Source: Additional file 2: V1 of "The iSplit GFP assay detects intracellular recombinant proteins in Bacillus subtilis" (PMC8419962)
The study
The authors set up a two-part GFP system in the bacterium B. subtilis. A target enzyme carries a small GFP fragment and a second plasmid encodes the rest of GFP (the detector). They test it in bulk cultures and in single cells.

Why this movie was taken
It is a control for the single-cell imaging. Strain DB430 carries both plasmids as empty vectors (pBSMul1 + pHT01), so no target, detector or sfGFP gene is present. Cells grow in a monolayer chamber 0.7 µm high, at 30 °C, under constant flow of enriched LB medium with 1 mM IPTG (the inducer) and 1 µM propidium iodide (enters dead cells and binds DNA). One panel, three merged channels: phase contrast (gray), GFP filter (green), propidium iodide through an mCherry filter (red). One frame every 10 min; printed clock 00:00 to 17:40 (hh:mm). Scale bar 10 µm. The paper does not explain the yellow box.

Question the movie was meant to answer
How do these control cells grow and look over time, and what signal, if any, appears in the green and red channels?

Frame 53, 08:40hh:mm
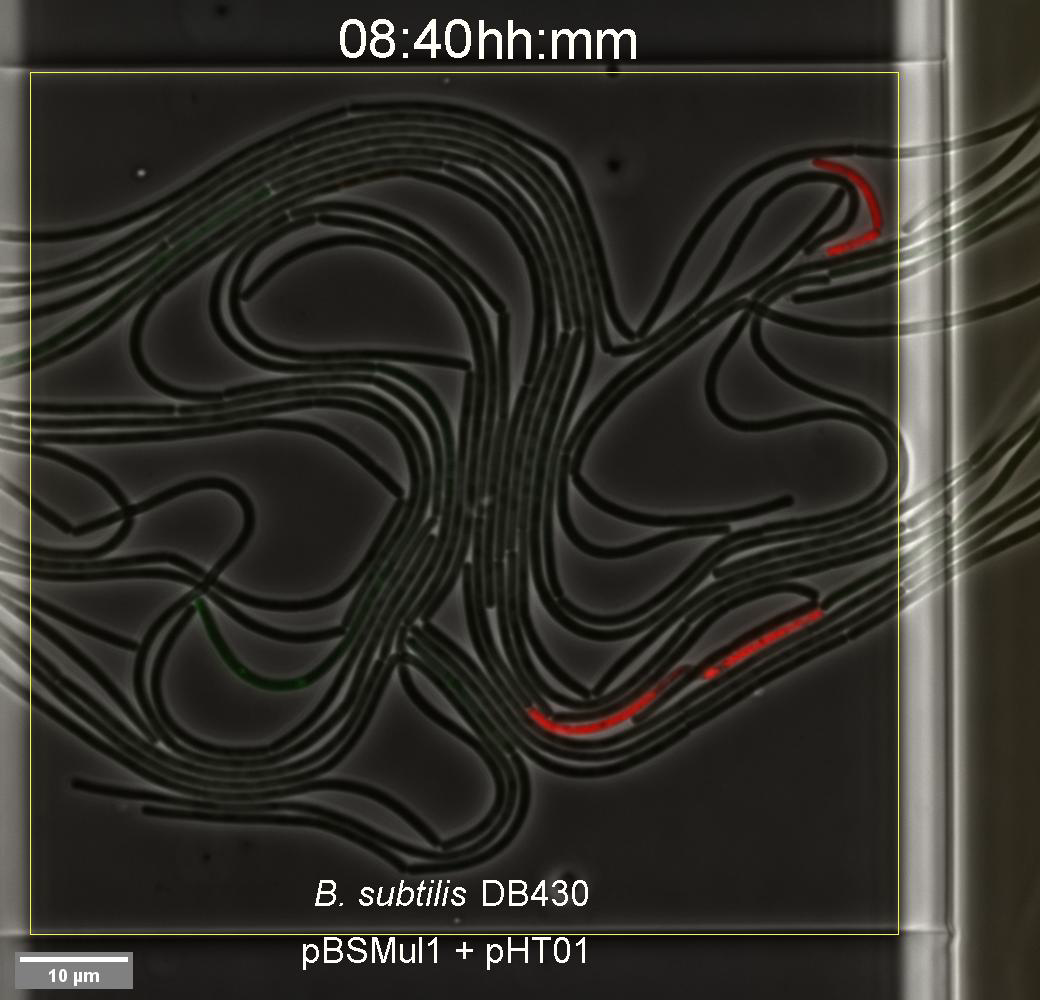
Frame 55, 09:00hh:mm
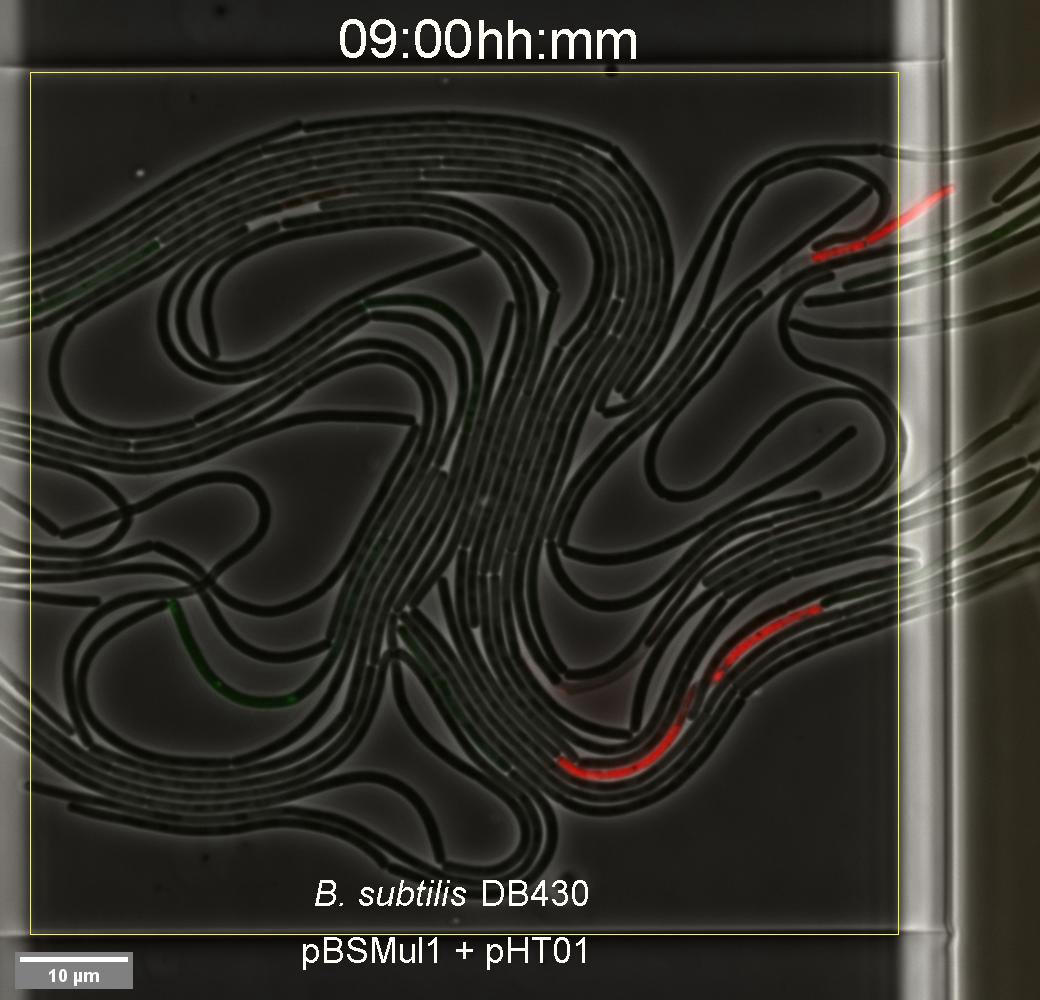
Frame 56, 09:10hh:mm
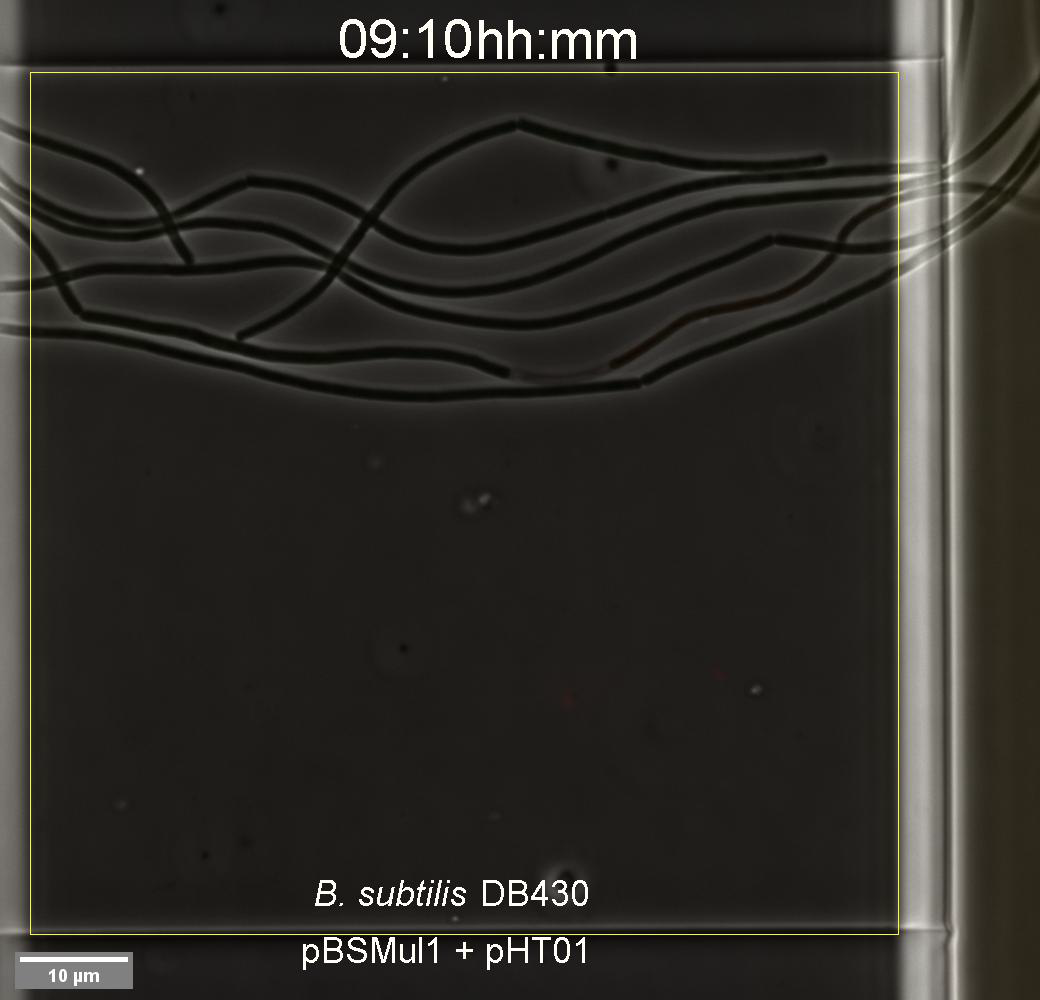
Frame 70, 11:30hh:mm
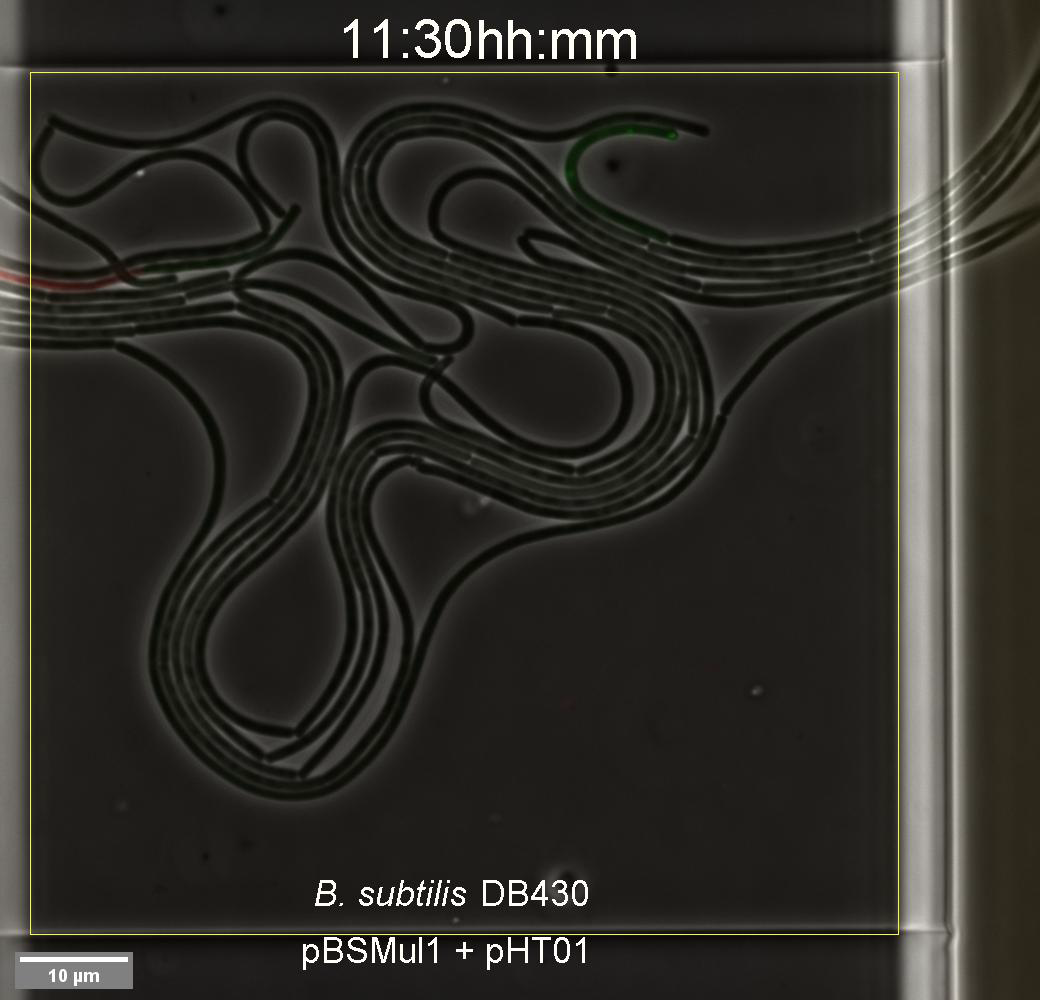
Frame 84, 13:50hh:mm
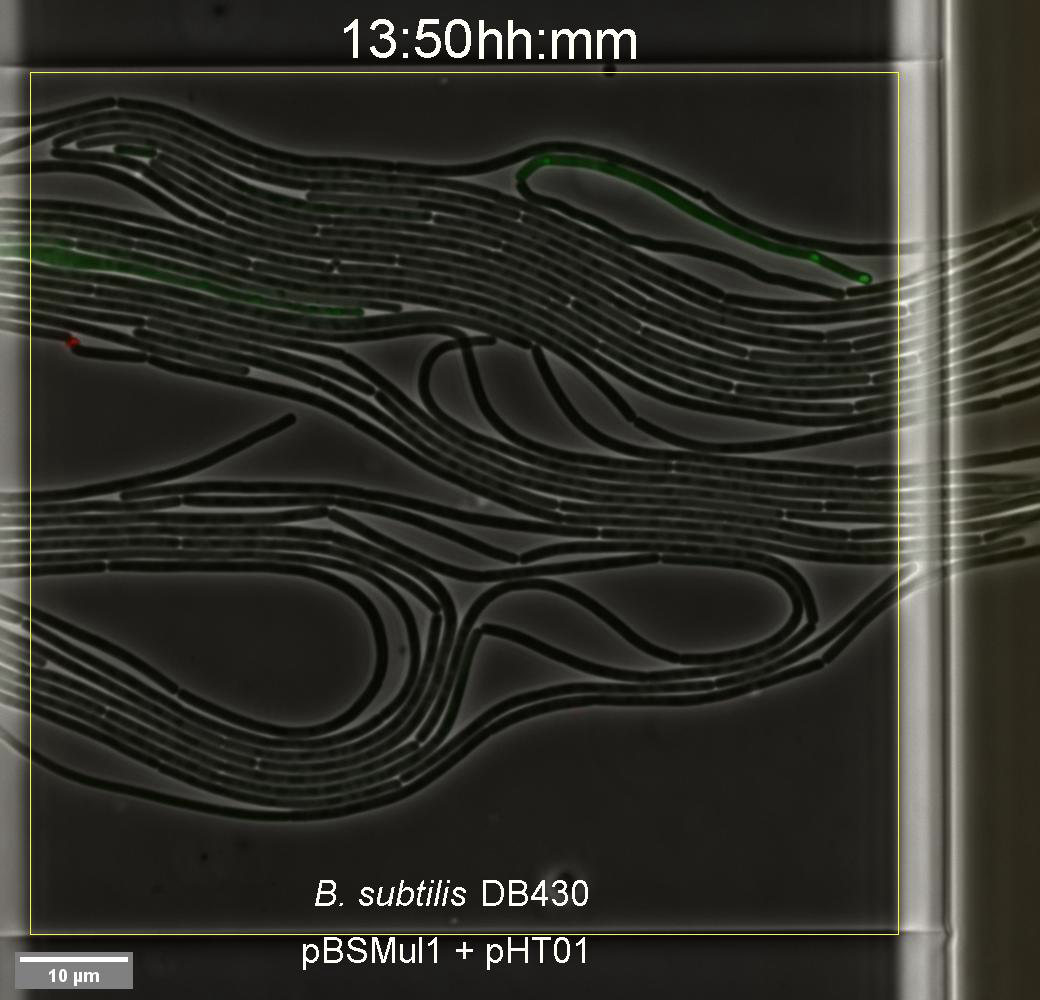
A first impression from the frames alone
One lineage in a strain with no GFP gene goes through a pulse: green-channel signal builds up while the segment grows about threefold, then fades. Seen: the segment is barely visible by 09:30-10:00. It becomes the clearest green signal in the movie by about 13:00, with unlabelled relatives directly beside it. The notes measure about 11 to 23 µm (10:00-11:30) and about 18 to 33 µm for its brighter part (12:40-13:50). It then dims while extending to about 57 µm. Inference: signal that holds or rises during elongation needs net accumulation, whereas the later dimming fits dilution. That looks like a transient, heritable state making an endogenous fluorophore (flavin or another stress product), not uniform background. Its doubling is also slower than the founders' 50 minutes. The compound is unknown, and one lineage is a small sample.

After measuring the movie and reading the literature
GFP-free bacterium glows green and passes it on
In a control strain that should have no green protein, one Bacillus line (1 of 1 measured) turned green and kept making the green material while growing about fivefold, whereas its neighbouring branch stopped and faded; other green patches arise in the same movie.

Limits first. This is one movie and one lineage measured over time. No spectrum, raw channel, genotype or plasmid-free control exists here, and the other three movies carry GFP parts, so the compound and the cause are untested. Values are green minus blue from a merged, compressed video.

At 09:10 the future green cell is as dark as its neighbours. By about 10:30 the edge of the signal coincides with a septum. From 09:50 to 12:30 mean brightness rises from 6.8 to 16.1 and length 3.3-fold, so total signal grows about 8-fold. Background is flat, nothing is clipped, and there is no propidium iodide signal. Accumulation is real in 1 of 1 lineage, as the first reader proposed.

Two features were missed. First, the two branches differ. In the upper arm, a stretch between two spots grows from 7.7 to 40 µm at nearly constant brightness, total rising 6-fold. The lower arm grows from 11.5 to 18.6 µm with no net gain; with a dark-sister baseline its total goes from 65 to 48. That is one pair. Second, the bright branch contains three sharp spots lasting over three hours. Eight of eight brighter patches elsewhere have spots, but at least five dimmer ones have none. Two other lines followed by eye also brighten from faint or dark cells and carry spots; their totals were not measured.

Against the first report, the 'pulse' is a plateau until about 15:00, then a slow fall to about 60% by 17:30, while the spot-bearing end has left the chamber. Dilution alone would remove more. Slow growth does not mark the state, because one dark sister grew no faster; this also removes an independent sign of stress.

The paper says this control showed no GFP fluorescence. Its Fig. 6A still contains faint green strands and a bright spot, not discussed. Its cytometry counts only 0.18% of control cells as fluorescent, so the state is rare in flasks.

The likeliest cause is an endogenous green material, partly in inclusions, kept unequally. Stress-raised green autofluorescence is known in E. coli (PMC6092379) and unequal inheritance of tagged aggregates in B. subtilis (PMC10536567). Empty-vector noise in B. subtilis is also known, but from vectors holding a fluorescent gene. A stray split-GFP strain is less likely but not excluded; the low-expression strain shows similar early green lines. What is new is the time course in one supposedly GFP-free line. Genotyping and a spectrum would settle it.

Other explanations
1. Carry-over of a GFP or split-GFP strain or plasmid: about 18%. FOR: foci resemble those of split-GFP cells in Fig. 6C,D, and V3 also has scattered green lines with bright spots at 02:30-06:40. AGAINST: sfGFP cells are green from frame 1; V3 turns green nearly everywhere by 08:10-11:30 while most V1 cells stay dark to 17:40; three V1 lines arise from faint or dark cells. Test needed: genotyping, not possible here.

2. Dye or medium component taken up by altered cells: about 10%. AGAINST: R minus B is negative in the segment, while propidium-positive cells are strongly red. An LB fluorophore is not excluded.

3. Optical, codec or display artefact: about 5%. AGAINST: flat background, dark neighbours in the same plane, a free unpacked loop that is green. Packing explains part of the faint colony-wide green (bundle 3.5, free cells 0.5), and codec blocks inflate focus counts in dense frames.

4. Sporulation or another developmental programme: about 5%. AGAINST: the cell elongates throughout and no spore is seen.

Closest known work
Nearest opened: PMC6092379 (passages). Bactericidal stress raises green autofluorescence in E. coli, needs new protein synthesis, flavins suggested. Same: actively accumulated green signal. Different: drug-treated populations; no lineage or foci in the passages read.

PMC10536567 (passages): GFP-tagged protein aggregates in B. subtilis sit at poles and segregate asymmetrically. Same: long-lived foci kept by one branch. Different: engineered, labelled aggregates.

PMC4038550 (passages): single-cell noise of empty-vector B. subtilis reporters, up to about twofold above autofluorescence of the parent, from spurious transcription of a fluorescent-protein gene. Same: empty-vector background in single cells. Different: those vectors contain a fluorescent-protein gene, which is stated to be absent here; snapshots only.

PMC7193368 (passages): B. subtilis tolerates 514 nm but not blue imaging light. Bears on light stress only.

PMC9231254 (abstract only): flavin autofluorescence in Cupriavidus.

Left as new: green accumulation, foci and divergence of sister branches followed in time in B. subtilis stated to carry no fluorescent-protein gene (1 lineage).

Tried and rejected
Thresholded area as integrated signal: the threshold exaggerates the rise, so traced midlines were used. Frame-80 midline: the path doubled back, discarded. Frame-80 lower-arm value: used at most as 'near bundle level'. Lower-arm total with same-frame baseline: confirms no net gain, with one outlier and a lower last value. 'Foci in every green patch': rejected, at least 5 patches have none. 'Only the sister holding the foci produces': dropped as a claim, one pair only and cause untested. Halt of growth between the two tip foci: not claimed, no septum resolved. Drift, clipping and red bleed-through tested and rejected. Literature searches for rare autofluorescent B. subtilis cells, heritable autofluorescence with aggregates and unlabelled autofluorescent foci found no match, in titles and abstracts only.

